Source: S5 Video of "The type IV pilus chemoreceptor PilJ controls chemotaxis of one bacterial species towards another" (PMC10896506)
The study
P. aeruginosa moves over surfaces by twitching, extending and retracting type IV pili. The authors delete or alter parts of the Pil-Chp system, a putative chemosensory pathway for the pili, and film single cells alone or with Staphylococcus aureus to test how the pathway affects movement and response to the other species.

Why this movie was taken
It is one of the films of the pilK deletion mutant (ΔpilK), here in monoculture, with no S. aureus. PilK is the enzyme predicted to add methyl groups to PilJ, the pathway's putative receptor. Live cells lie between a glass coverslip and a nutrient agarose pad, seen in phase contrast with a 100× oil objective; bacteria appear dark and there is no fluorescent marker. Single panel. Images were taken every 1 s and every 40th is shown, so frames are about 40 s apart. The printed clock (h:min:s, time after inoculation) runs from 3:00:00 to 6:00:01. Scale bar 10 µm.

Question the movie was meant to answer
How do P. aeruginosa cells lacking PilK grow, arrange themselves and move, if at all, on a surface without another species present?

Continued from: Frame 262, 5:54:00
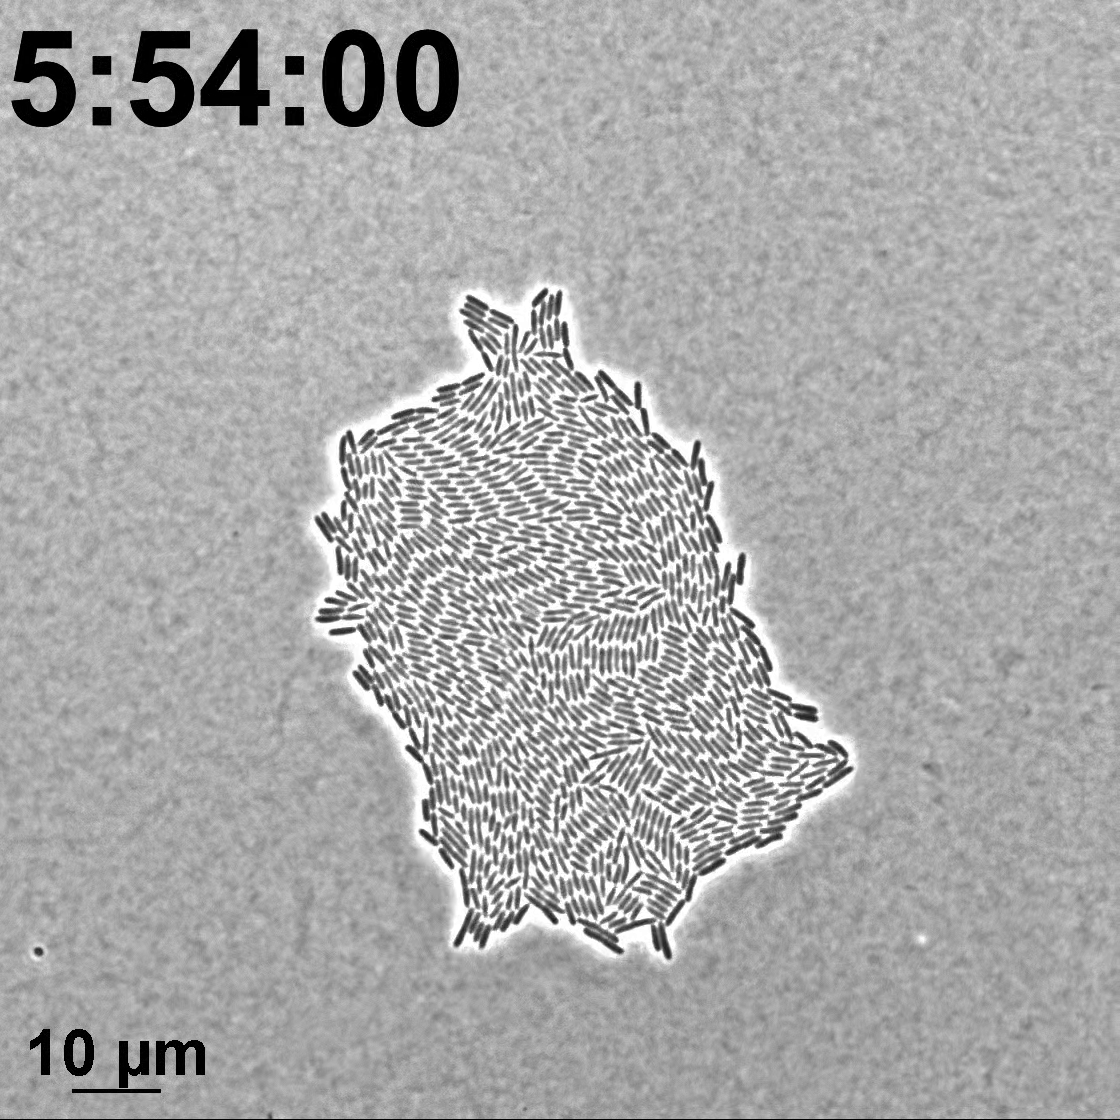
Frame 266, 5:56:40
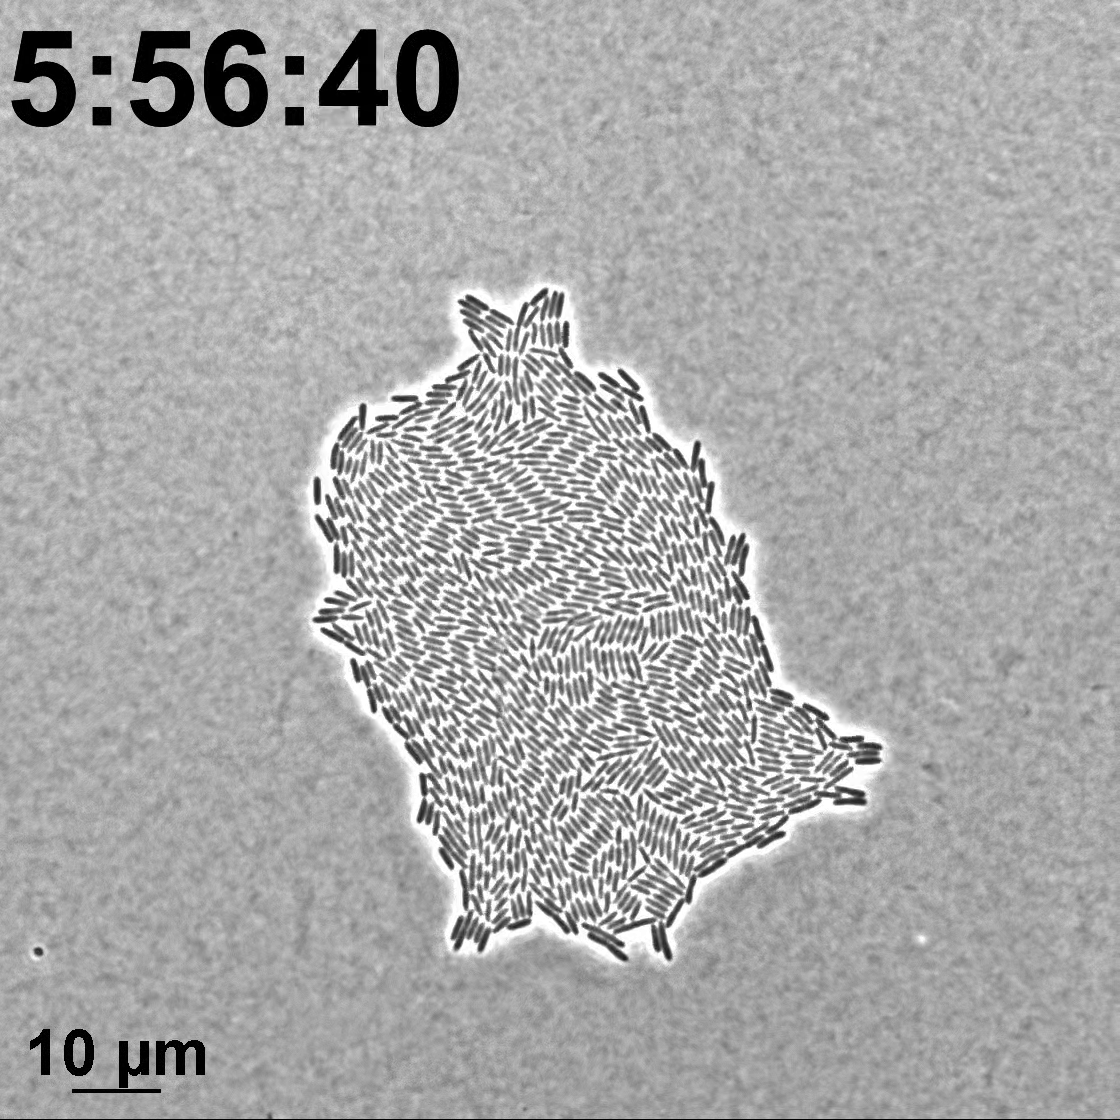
The ΔpilK raft releases growth stress mainly through the lower lobe's corner. Between 5:54:00 and 5:54:40, rods flood the notch above it and absorb the small bundle that had slid out, while the tip stays still. Only afterwards does the tip gain about 3 to 3.5 µm over two minutes, as rods behind it turn to point outward and the corner opens into two short prongs. This filling-then-extrusion order suits crowded cells pushing from behind, though pilus pulls by the leading rods could add to it.

At the waist, the rod that had slipped out lies beside neighbours by 5:54:40, and the upright rod on the upper flank folds toward the edge by 5:56:00; adhesion or capillarity may hold them there. On the opposite side, the square shoulder lasts until 5:56:00, then bulges about 1.5 µm and rounds off within 40 seconds, leaving a few rods loosely attached. Such a sudden, collective slip again favours stored growth stress. No cell travels away.

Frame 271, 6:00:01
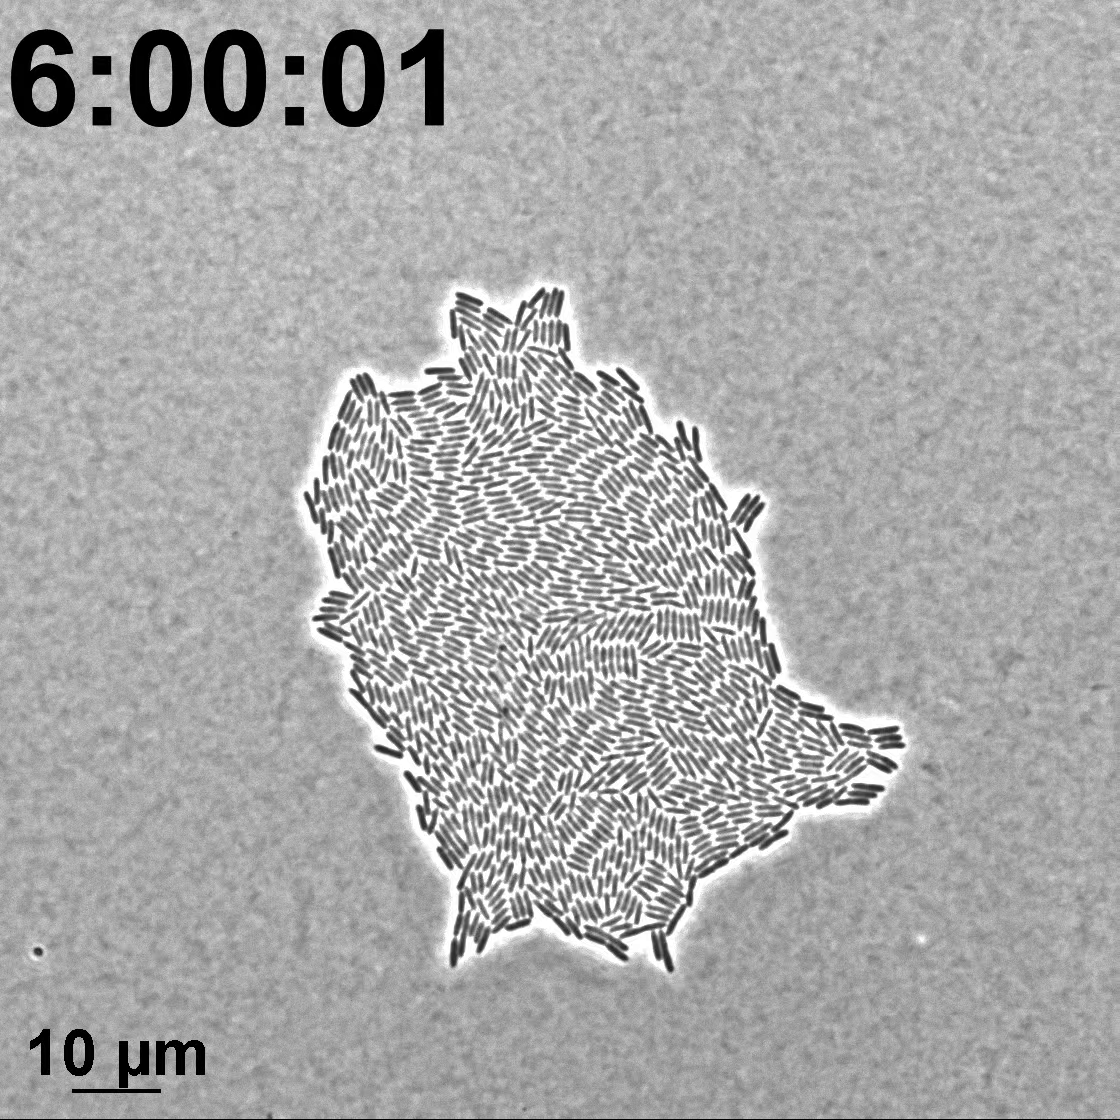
The ΔpilK raft ends the movie as it has behaved throughout, turning growth into brief slips at its edge. The rounded upper shoulder sharpens into a peak that gains about 3 µm, fastest between 5:58:00 and 5:58:40, as rods inside it align with the flank. That collective alignment suits crowded cells being squeezed out along a shared axis.

On the opposite flank, a rod juts out in the same 40 seconds, neighbours then line up beside it, and the small bundle ends barely touching the raft. Its lone first move fits a short pilus pull, though squeezing could eject it too. The lower lobe's corner gains roughly 1.5 to 2 µm by 5:57:20, then slows as rods gather alongside its leaders. Another small dark dot forms near the waist in the last minute, so a cell may again be tipping up in the crowd.

Over three hours, about 35 cells have become roughly 1,100, so cells lacking PilK grow well and stay largely as one layer. At these 40-second samples, none shows sustained twitching or lasting dispersal; this raft alone cannot assign a role to the loss of PilK or to pili.

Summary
ΔpilK *P. aeruginosa* rods elongate and divide in a thin film under agarose, and crowding turns their growth into mechanical stress. The 20 µm raft of about 35 cells at 3:00:00 becomes a 45 µm raft by 4:45:20. At 6:00:01 it is about 77 µm long and holds roughly 1,100 cells. Its area grows about 31-fold, doubling every 36 minutes with no slowing. Early growth lengthens the raft; from about 4:30 much of it fills notches and widens the flanks. Rods form aligned patches that probably buckle and turn toward the least resistance, releasing stress in separate slips. From as early as 3:42, single rods, pairs or bundles sometimes move 2–4 µm within 40–80 seconds, then stall. One probably detaches by 5:11:20 and is taken back by 5:19:20. Pili may pull in other work on this species, but they are invisible here, so their share is unknown.

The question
The movie answers this partly. It shows growth and arrangement clearly: without PilK, cells divide well and stay as one connected, largely single-layered raft of locally aligned rods (3:00:00, 4:45:20 and 6:00:01). Movement is less clear. I saw no sustained single-cell travel or lasting dispersal. Brief jumps, such as 3:42:00–3:43:20, 4:06:00–4:06:40, 4:58:00–4:59:20, 5:10:40–5:11:20 and 5:18:40–5:19:20, are faster than cell elongation but could come from pilus retraction or squeezing. The nearly free rod at 5:24:00 stayed put. Forty-second sampling could miss short back-and-forth motion.

Companion films from the same study help. The wild-type monoculture (S1) also starts as a tight raft, but single cells leave it while it is still several times smaller than this one becomes, and dozens surround it at the end. Another ΔpilK monoculture (S6, labelled hypermotile) sheds single cells from about 4:10 and ends loosely scattered over a wide area. So this raft is unusually cohesive, but losing PilK does not always prevent movement: ΔpilK cells can behave in at least two ways. With one film of each, how common each is, and why they differ, remains open, and none of these films lacks pili.

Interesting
1. Edge rods move in bursts, then stall. Growth stress may build until contacts slip, or pili may pull briefly. The bursts are certain; the cause is not. Full 1-second frames, pilin labelling and ΔpilA or ΔpilT ΔpilK strains could separate these.

2. Barely attached rods stay near the raft and are reabsorbed, as at 5:19:20 and 5:35:20, whereas cells leave the rafts in S1 and S6. Growth of the raft toward them explains much of this, but adhesion, capillarity or pilus contacts may hold them. I am fairly sure of the pattern and unsure of the force. Pilin labelling in raft-forming and hypermotile ΔpilK cells, matrix-deficient and pilus-less mutants, or a wetter pad, would test it.

3. A dark spot where differently aligned patches meet is strong from 5:43:20 to 5:45:20 and gone by 5:46:00. Smaller dots appear within about 2 µm of it at 5:30:40–5:34:40 and 5:49:20, and about 4 µm away at 6:00:01. Cells may repeatedly tip upright there, then lie flat, failed starts of a second layer; steady area growth fits the raft remaining mostly flat, since in *E. coli* a second layer slows area growth (PMC4208374). A flaw or object at that place is also possible. I am only moderately sure. Three-dimensional membrane-dye imaging, a death stain and orientation maps could test this and show whether such sites favour tipping.

